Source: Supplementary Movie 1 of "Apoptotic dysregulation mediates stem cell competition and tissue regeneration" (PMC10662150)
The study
The authors isolate hair follicle stem cells (HFSCs) from mouse skin, stably knock down the pro-apoptotic protein Bax with an shRNA (BaxKD), and ask how this changes the cells themselves and the cells around them. Control cells carry a scrambled shRNA and are called WT.

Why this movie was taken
It is live imaging of the two populations grown together. WT and BaxKD HFSCs were seeded 1:1 and kept in standard culture until there was substantial cell-cell contact; imaging began 5 days after seeding, with no added treatment, at 37 °C and 5% CO2. Brightfield is overlaid with fluorescence: WT cells are shown in blue, BaxKD cells in red. The colours are population labels, not reporters of activity. The movie covers 15 h and shows various imaging fields, so the view changes between fields. There is no printed clock or scale bar in the frames seen, and the frame interval is not stated.

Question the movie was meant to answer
How do the cells of each population look and behave over several hours when they share a dish, and does it depend on which cells are next to them?

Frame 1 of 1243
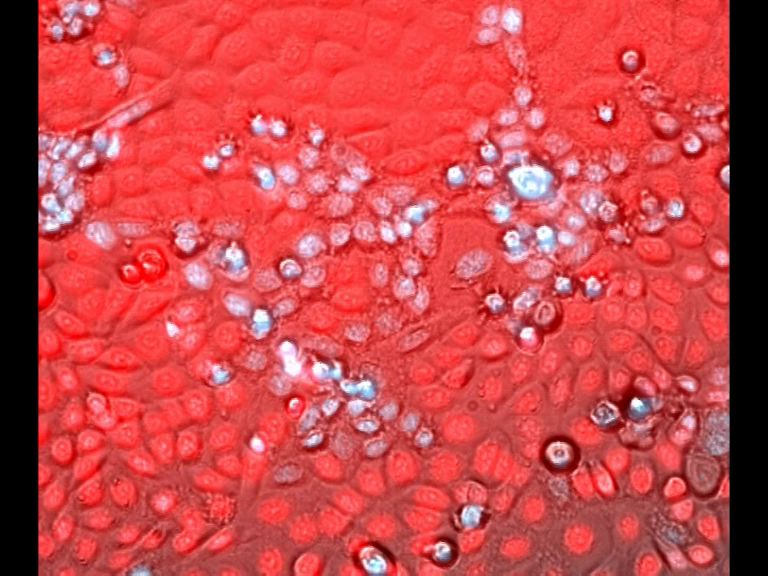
Two populations of mouse hair follicle stem cells share this dish, and they differ in how readily they can die. In a normal cell, stress activates Bax, which permeabilises the outer mitochondrial membrane, releasing cytochrome c and switching on caspases. BaxKD cells have less of this protein, so they should have a higher threshold for apoptosis. Grown together, the cells let us ask whether that change also alters the fate of WT neighbours through contact, crowding or secreted signals.

Five days after 1:1 seeding, the BaxKD cells dominate this field as a spread epithelial sheet, closely packed on one side and looser on the other, with clear nuclei and nucleoli. The WT cells sit in islands and strings between them. Some WT cells still lie flat, with oval nuclei and grainy surroundings, but many are small, rounded and refractile, and several bear spiky projections, probably retraction fibres or blebs left as they lose adhesion. That suggests stress or death concentrated in WT cells, although rounding alone could also be mitosis, and a few BaxKD cells are rounded too. One field at one time cannot show whether WT cells were lost or simply settled unevenly; following individual cells will.

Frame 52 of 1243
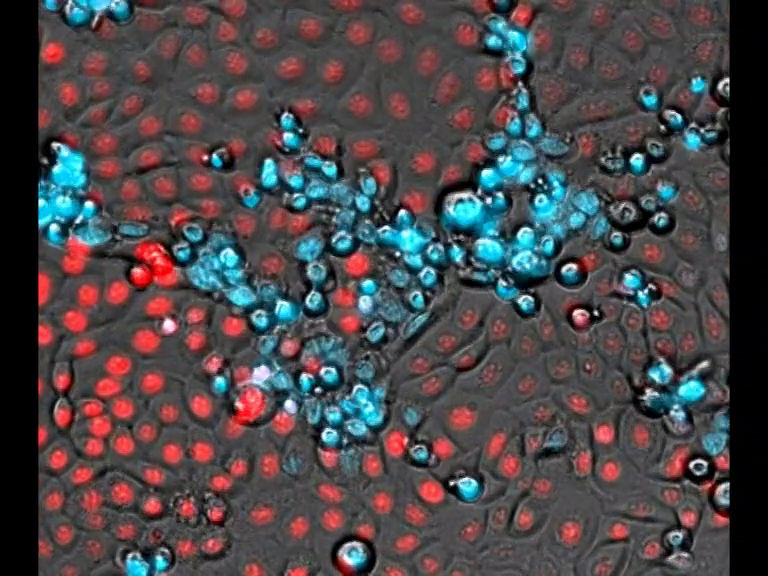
WT cells are losing their spread shape and piling into compact, refractile clumps, while the BaxKD sheet around them stays flat and intact. The WT islands keep roughly the same positions, but more of their cells are round and heaped together. The clump near the right edge has drawn into a tight cluster with projecting lobes, and the large WT body in the main island has shifted and now stands out as a rounded mass. Few rounded cells visibly respread, so mitosis explains little of this; weakening adhesion and probably apoptosis fit better. Without a caspase marker or lysis, death is not proven.

The BaxKD cells are not entirely quiet. A large, granular BaxKD body appears abruptly beside a WT island, lying over flat cells, so it is probably a detached cell or clump that drifted in rather than a neighbour rounding in place. A small group far from the islands has turned grainy, so knockdown does not appear to make every cell stress-proof. The fading haze is an imaging change; it reveals that the BaxKD label is mainly nuclear and reports no change in Bax.

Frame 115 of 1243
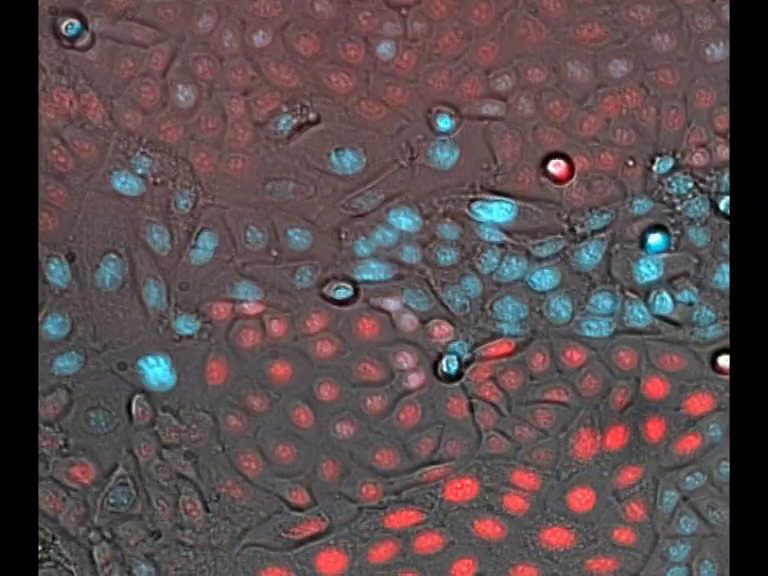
In the first field, WT cells went on rounding until few flat ones remained, and the islands tightened into thick clumps, which supports adhesion loss and probable death over mitosis. The large granular BaxKD body beside them became lobed, slid across its neighbours and left, with intact flat nuclei where it had lain, so it was already detached and perhaps dead.

The movie then moves to another field, so the flat WT cells seen now have not recovered. Here WT cells hold a broad band between BaxKD sheets, with mostly spread bodies and intact oval nuclei. BaxKD contact therefore does not doom every WT cell at once; dose, crowding or how long stress has built up may matter. At the border, though, a spindly WT cell touching BaxKD cells grows branched processes, then shrinks into a refractile ball. Close by, two rounded BaxKD cells, joined like fresh daughters, flatten into the sheet, so rounding here was probably a division. The WT cell with a large lobed nucleus stays attached, perhaps polyploid after a failed division. Grainy cells in both populations show that stress is not confined to WT.

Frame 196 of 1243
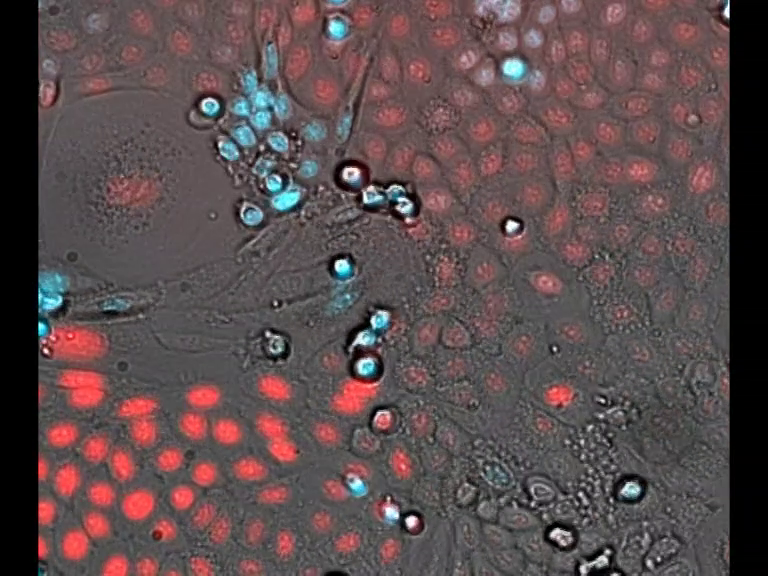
WT cells in the broad band now start to fail too, so their earlier healthy spread was probably a delay rather than protection. At the border with the BaxKD sheet and at one end of the band, WT cells contract into bright, refractile clumps, and one breaks into a dark, grainy cluster, as expected for a dying cell. WT cells elsewhere in the band stay spread, so the loss is local. The lobed WT nucleus narrows as its cell stretches into a spindle beside a neighbour, probably through actomyosin contraction or squeezing by adjacent cells.

BaxKD cells also thin and separate in places, but one that had drawn up and rounded flattens again, showing that contraction is reversible.

The movie then moves to a third field, where a small WT island shows more rounded cells at its edge while nearby BaxKD nuclei hold their pattern. A giant, granular BaxKD cell stays attached, perhaps senescent, differentiated or polyploid; lower Bax could help such a cell persist, but this is untested here.

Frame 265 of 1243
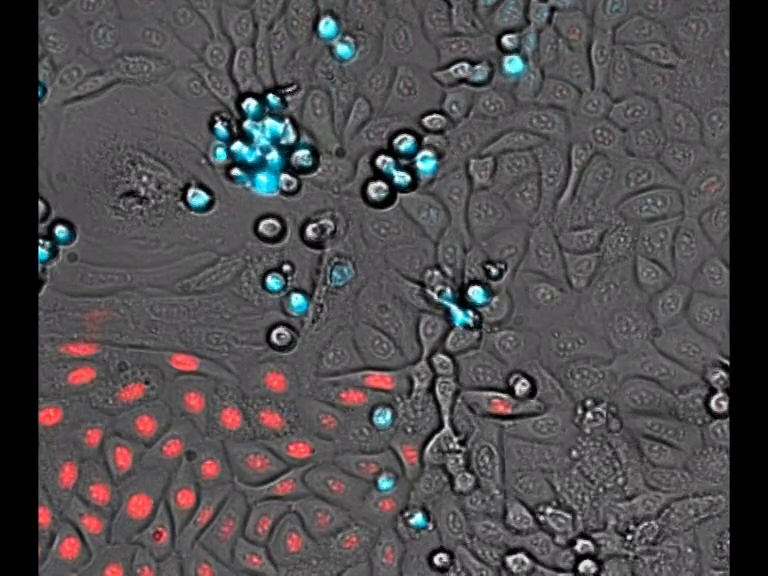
The small WT island has now collapsed: cells at its edge round first, then the rest draw inward, leaving a tight heap of refractile balls where most cells had been flat. A spindly WT cell beside the giant cell also retracts. This fits loss of substrate grip under continuing actomyosin contraction, probably on the way to apoptosis. One lone WT cell stays spread, so timing varies between WT cells even here.

The strongly labelled BaxKD sheet keeps its nuclei and attachment, though its cells become more angular and some turn grainy. One large BaxKD nucleus above it loses label while its neighbours stay bright, perhaps from protein leakage or turnover. The giant cell also fades and its perinuclear region coarsens, weakening my suggestion that low Bax is helping it persist.

Elsewhere, very faintly labelled cells narrow, some forming a contracted strand, and others break into granules. Their fading signal makes population identity uncertain, so their stress cannot confidently be assigned to BaxKD.

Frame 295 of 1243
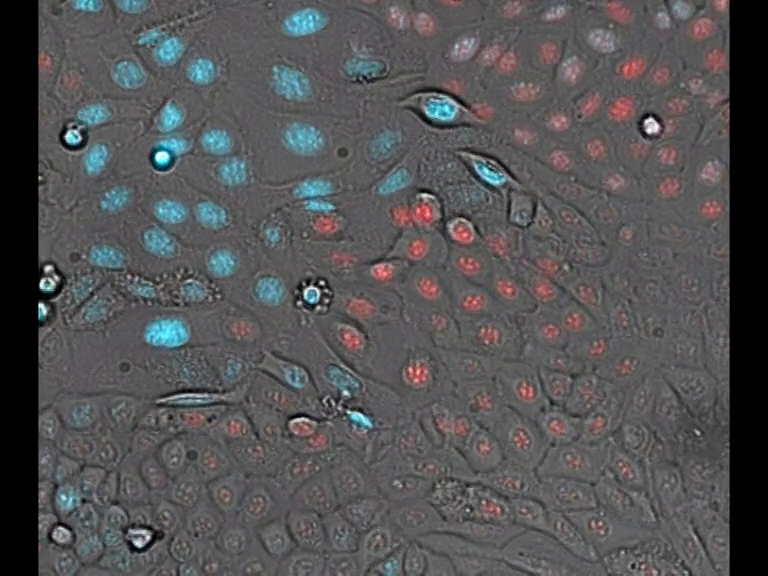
The movie has moved to a fourth field, where WT cells again begin mostly well spread; the islands seen before have not recovered. WT cells bordering the BaxKD cells contract first. Two at the upper border pull in to refractile spindles with tapered tails, and near the lower border a grainy WT cell probably becomes the compact, elongated one now there, while another breaks up at its edge. Most WT cells deeper inside keep flat, oval nuclei. That pattern is consistent with a contact or short-range effect, although mechanical crowding at the boundary could produce it too.

Granules or vacuoles surround several WT nuclei, but a row of such cells persists, so graininess does not mean immediate death. One shrunken WT cell ringed by blebs scarcely changes, probably because it was already dying or dead.

A few BaxKD cells facing the WT cells also contract, while most of their sheet stays attached. Some nuclei carry both signals, leaving their identity uncertain.

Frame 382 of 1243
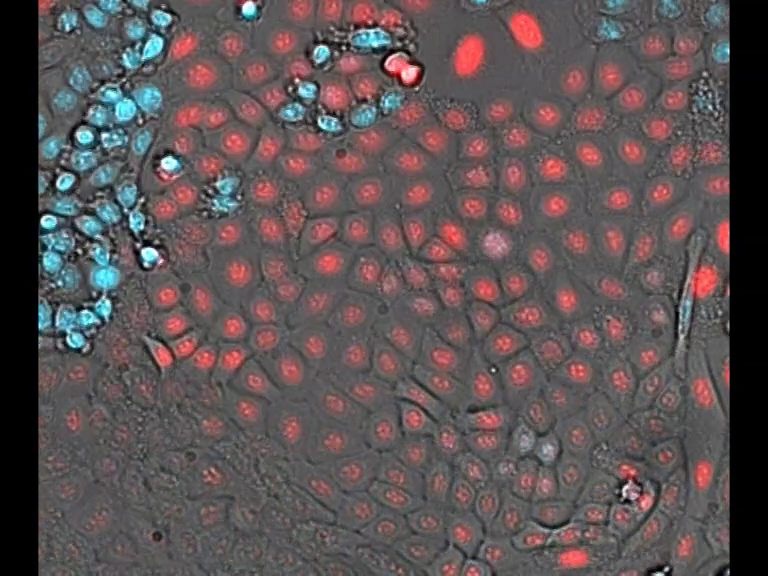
WT cells deep inside the fourth field now fail as well, so the damage did not stay at the border. Border cells round into beads and clumps first; interior cells then retract into spindles and stellate shapes on thin tethers, as expected when contractile tension outlasts adhesion, and several pile together. The grainy WT row that I said persisted has mostly collapsed into blebbed, refractile bodies, so graininess there was probably an early stage of dying. A few WT cells with large nuclei stay flat. Some BaxKD cells also narrow or round, but more of their sheet stays attached.

The movie then moves to a fifth field. A WT pair isolated within a BaxKD sheet crumples into a jagged, grainy cluster, and the large WT island becomes more compact and refractile. By contrast, BaxKD cells ringed by WT cells keep intact nuclei, although a dumbbell-shaped, refractile BaxKD body at the ring's edge does not respread. That asymmetry suggests mixed contact is better tolerated by BaxKD cells than by WT cells, although a shared stress meeting different death thresholds could produce the same outcome.

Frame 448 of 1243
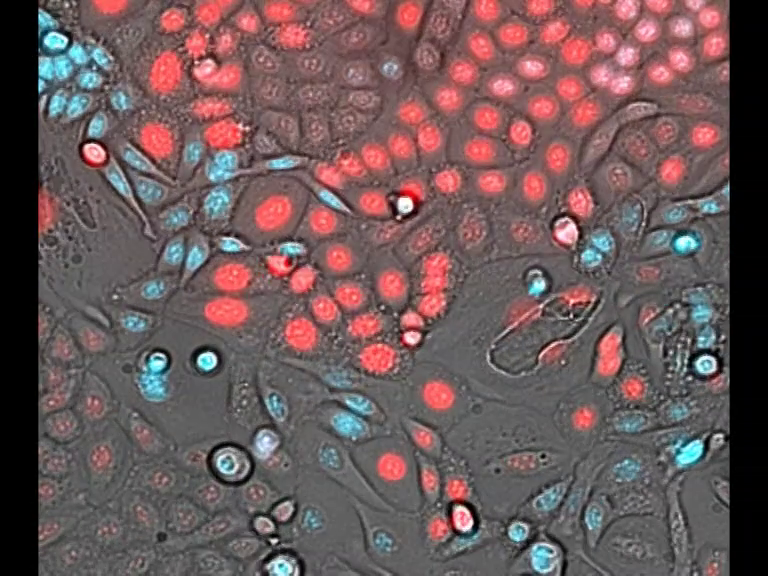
WT cells in the fifth field finish losing their grip: the island breaks from a crowded clump into separate refractile balls, and the jagged pair inside the BaxKD sheet resolves into two tight spheres that never respread. The WT spindle on the far side retracts into a ball early on. Persistent rounding without daughters argues against mitosis and fits late apoptosis, although lysis is still not shown.

BaxKD cells mostly stay flat and joined, and weakly labelled flat cells now lie beside the scattered WT balls, so survivors have probably spread into vacated space, as other epithelia do. Their label fades to small nuclear spots, possibly nucleoli, which says nothing about Bax. Protection is partial: one BaxKD cell fragments mid-sheet and condenses to a ball despite being surrounded by BaxKD neighbours. A second cell there, which carried both signals while flat, blebs later; as it condenses, its BaxKD signal disappears and its WT signal rises. The label of a refractile body may therefore not report which population it came from.

The movie then moves to a sixth field, where the populations interweave. Many WT cells are spread or spindle-shaped, and rounded cells of both populations are already present.

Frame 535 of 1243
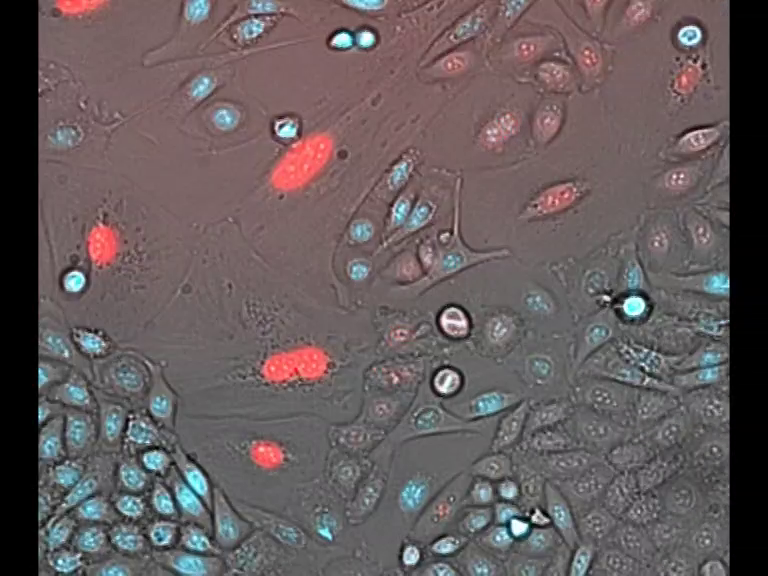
WT cells woven through the sixth field contract together, while most BaxKD cells beside them hold their grip. WT spindles along the upper border shorten first and pull into a jagged, refractile cluster; later, those lower down draw into beaded strings. Three BaxKD cells narrow and taper toward the cluster, so contracting WT cells probably tug on attached neighbours, although these BaxKD cells could be contracting themselves.

BaxKD cells also divide here. One with a large nucleus rounds and pinches at its waist, leaving two grainy daughters that flatten and separate, and a weakly labelled cell forms a metaphase plate and splits. Other BaxKD cells show reversible stress: a grainy cluster flattens again, and one grainy cell spreads and loses most of its granules. In BaxKD cells, then, graininess need not lead to death, consistent with a raised mitochondrial threshold, but not proof of it.

The movie then moves to a seventh field, where a dense WT island is still mostly spread. Enormous BaxKD nuclei, one bilobed or paired, suggest polyploidy. Two round, weakly labelled cells each carry a central bar, probably a metaphase plate, so some rounding here is mitosis.

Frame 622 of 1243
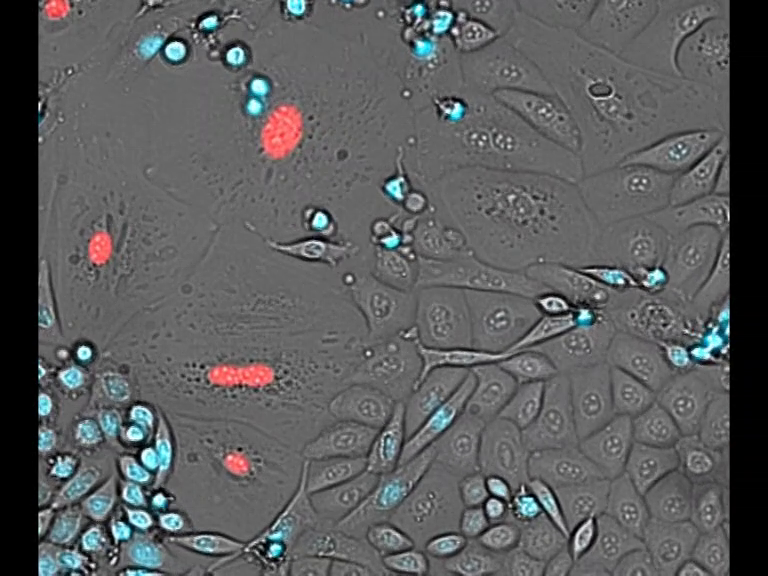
WT cells in the seventh field elongate and move before they fail, then collapse one after another. Five that surrounded two weakly labelled cells first stretch into a fan and then a string, as if crawling or being pulled, before successive cells snap into spiky balls. Staggered, abrupt collapse suggests that each crosses its own death threshold, as expected for mitochondrial apoptosis, though a neighbour's collapse could also trigger the next. In the dense island, WT cells facing the giant BaxKD cells round first, while many inside stay spread. One faintly WT-labelled spindle contracts and then partly respreads, so retraction is not always final.

The giant BaxKD cells remain attached. The oval nucleus becomes rounder as nearby fibres disappear, probably because tension eases. The weakly labelled sheet smooths into clear polygonal cells, so its graininess was reversible, but fading label leaves its identity uncertain. One metaphase cell splits into two daughters that flatten side by side. The other, which shows faint WT signal, also pulls into two masses, but then rounds as a single body and flattens as one visible cell, perhaps after failed cytokinesis.

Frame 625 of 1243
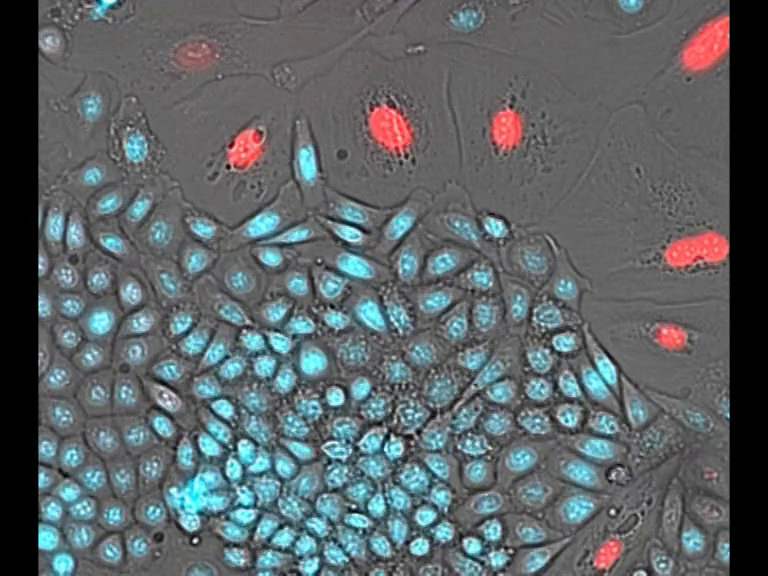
The movie moves to an eighth field, where WT cells form their largest and most intact island yet. The giant BaxKD nuclei, including the bilobed one, and the WT cells along the island's edge are the same individuals seen in the seventh field. This overlapping view therefore starts again at the beginning of the same period, and the spread WT cells facing the giants have not recovered.

WT cells on one side make a cobblestone sheet with sharp cell borders and clear nucleoli, as expected of healthy, cohesive epithelium. Toward the centre they become small, tightly packed and grainy, and one cluster is already heaped up, so crowding may stress them away from any BaxKD contact. At the edge they are elongated, and one spindle projects between two giant BaxKD cells, probably migrating or under tension.

The giant BaxKD cells lie extremely flat with vacuoles around their nuclei, consistent with senescence, differentiation or polyploidy. An island this broad can test whether WT collapse begins at the BaxKD border or in the crowded interior.

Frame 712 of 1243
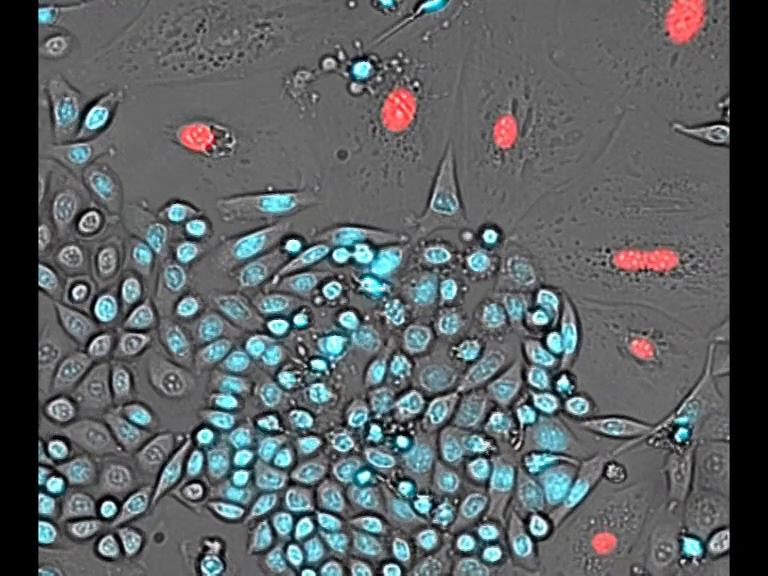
The large WT island fails from within as well as at its edge, which weakens the idea that direct BaxKD contact is required. WT cells facing the giant BaxKD cells round up early, but crowded interior cells heap up and bleb at nearly the same time, and the cobblestone sheet then loosens into separate, narrowed cells. Gaps open as cells shrink and pull apart, probably through contraction with weakening adhesion. A secreted factor, crowding or shared stress could reach cells beyond the border.

The clearest evidence for apoptosis so far is a WT cell among the giant BaxKD cells: it collapses into a ball with spiky arms, which then break into beads resembling apoptotic bodies. Late in this interval, interior cells also condense and fragment. The early heaped cluster instead spreads into a column, so heaping alone did not mark death.

The giant BaxKD cells remain flat. One faint nucleus loses its label while its granular cytoplasm persists, and another nucleus lies against a vacuole-like body, possibly engulfed debris.

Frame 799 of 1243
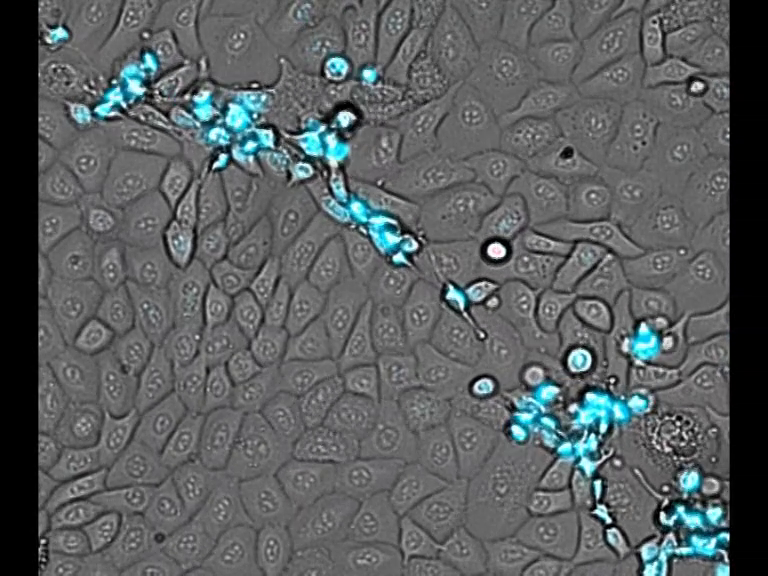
The movie moves to a ninth field, where a band of WT cells collapses within a confluent, very weakly labelled sheet. Scattered WT cells are already rounded at the start. The band then narrows into spindles, its lower group bunches up, and most WT cells finally condense into refractile clumps joined by thin strings. At the narrow middle, one flat WT cell shrinks into a spiky body with tapered tails, as if contraction outlasts its adhesion.

The sheet closes around the band without leaving large gaps. Its cells probably spread into vacated space, though they could also be squeezing the WT cells. They also divide: at least three round up and appear as pairs, so the sheet is gaining cells while the WT band fails. Rounded WT cells over the sheet later vanish, probably by detaching. The sheet's cells gain sharper polygonal borders and stay attached, but many nuclei begin with faint WT-like signal that fades, so I cannot assign them confidently to BaxKD.

A large cell with BaxKD signal loses its label while granules coarsen around its nucleus, again suggesting that low Bax does not prevent stress.

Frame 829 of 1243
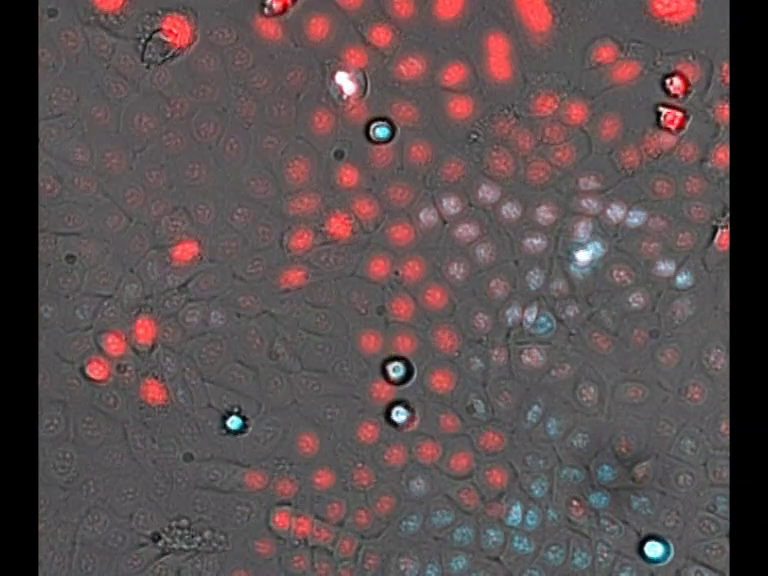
The movie moves to a tenth field, where a confluent epithelium holds together instead of collapsing. BaxKD cells form a continuous band that keeps its nuclei and attachment, flanked by very weakly labelled flat cells. Many cells beside it carry both signals or a faint WT-like signal, yet they stay spread too. If they are WT, contact with BaxKD cells is clearly not always lethal, but fusion, signal overlap or weak labelling leaves their identity open.

The strongly WT-labelled cells are mostly isolated refractile balls that shift over the sheet from view to view, probably dead cells that have lost their grip. Two weakly labelled cells round up and pinch into pairs before disappearing into the flat sheet; one first shows a metaphase-like bar, so these roundings are divisions rather than deaths.

BaxKD cells in one grainy cluster loosen and flatten while two beside them stay contracted and jagged, so BaxKD stress is again mixed: partly reversible, partly not.

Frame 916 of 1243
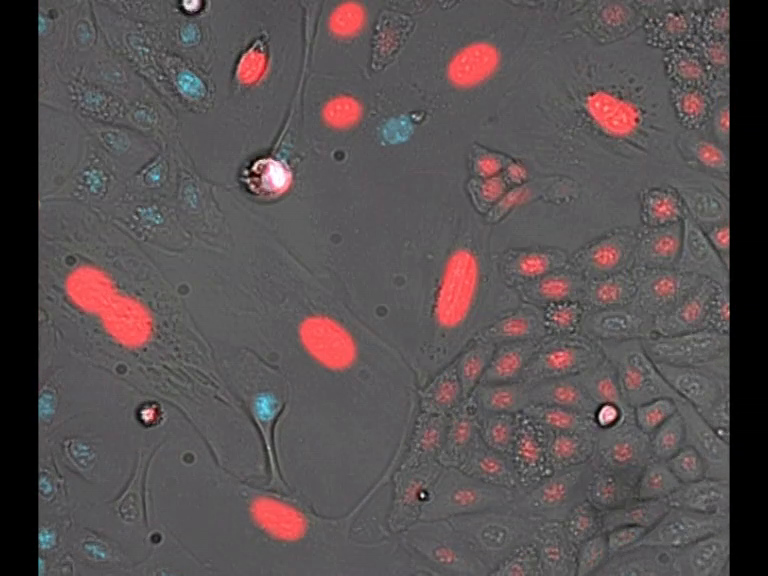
The cells I thought were holding together in the tenth field also fail, only later. The dual-signal and faint WT-like cells narrow, then draw into a taut, refractile cord, with a strand of contracted cells running down from it. As the BaxKD haze fades many look more purely WT, so part of their dual signal was probably overlap, but several cells in the cord still carry both signals, so their identity stays open. They pull in as a joined group, so cell-cell junctions probably outlast substrate adhesion under actomyosin tension; death itself is not shown. Most bordering BaxKD cells stay flat, though some turn angular.

The movie then moves to another field with giant BaxKD cells, including a bilobed nucleus; these are different cells from the earlier giants, so such cells recur across the dish. BaxKD cells divide here: a rounded one with a clear metaphase plate splits into two daughters, and four small rounded cells beside it flatten out, probably after recent division. A jagged BaxKD cluster relaxes, while another BaxKD cell contracts. A WT cell narrows onto a thin tail, and other WT cells remain spread but grainy.

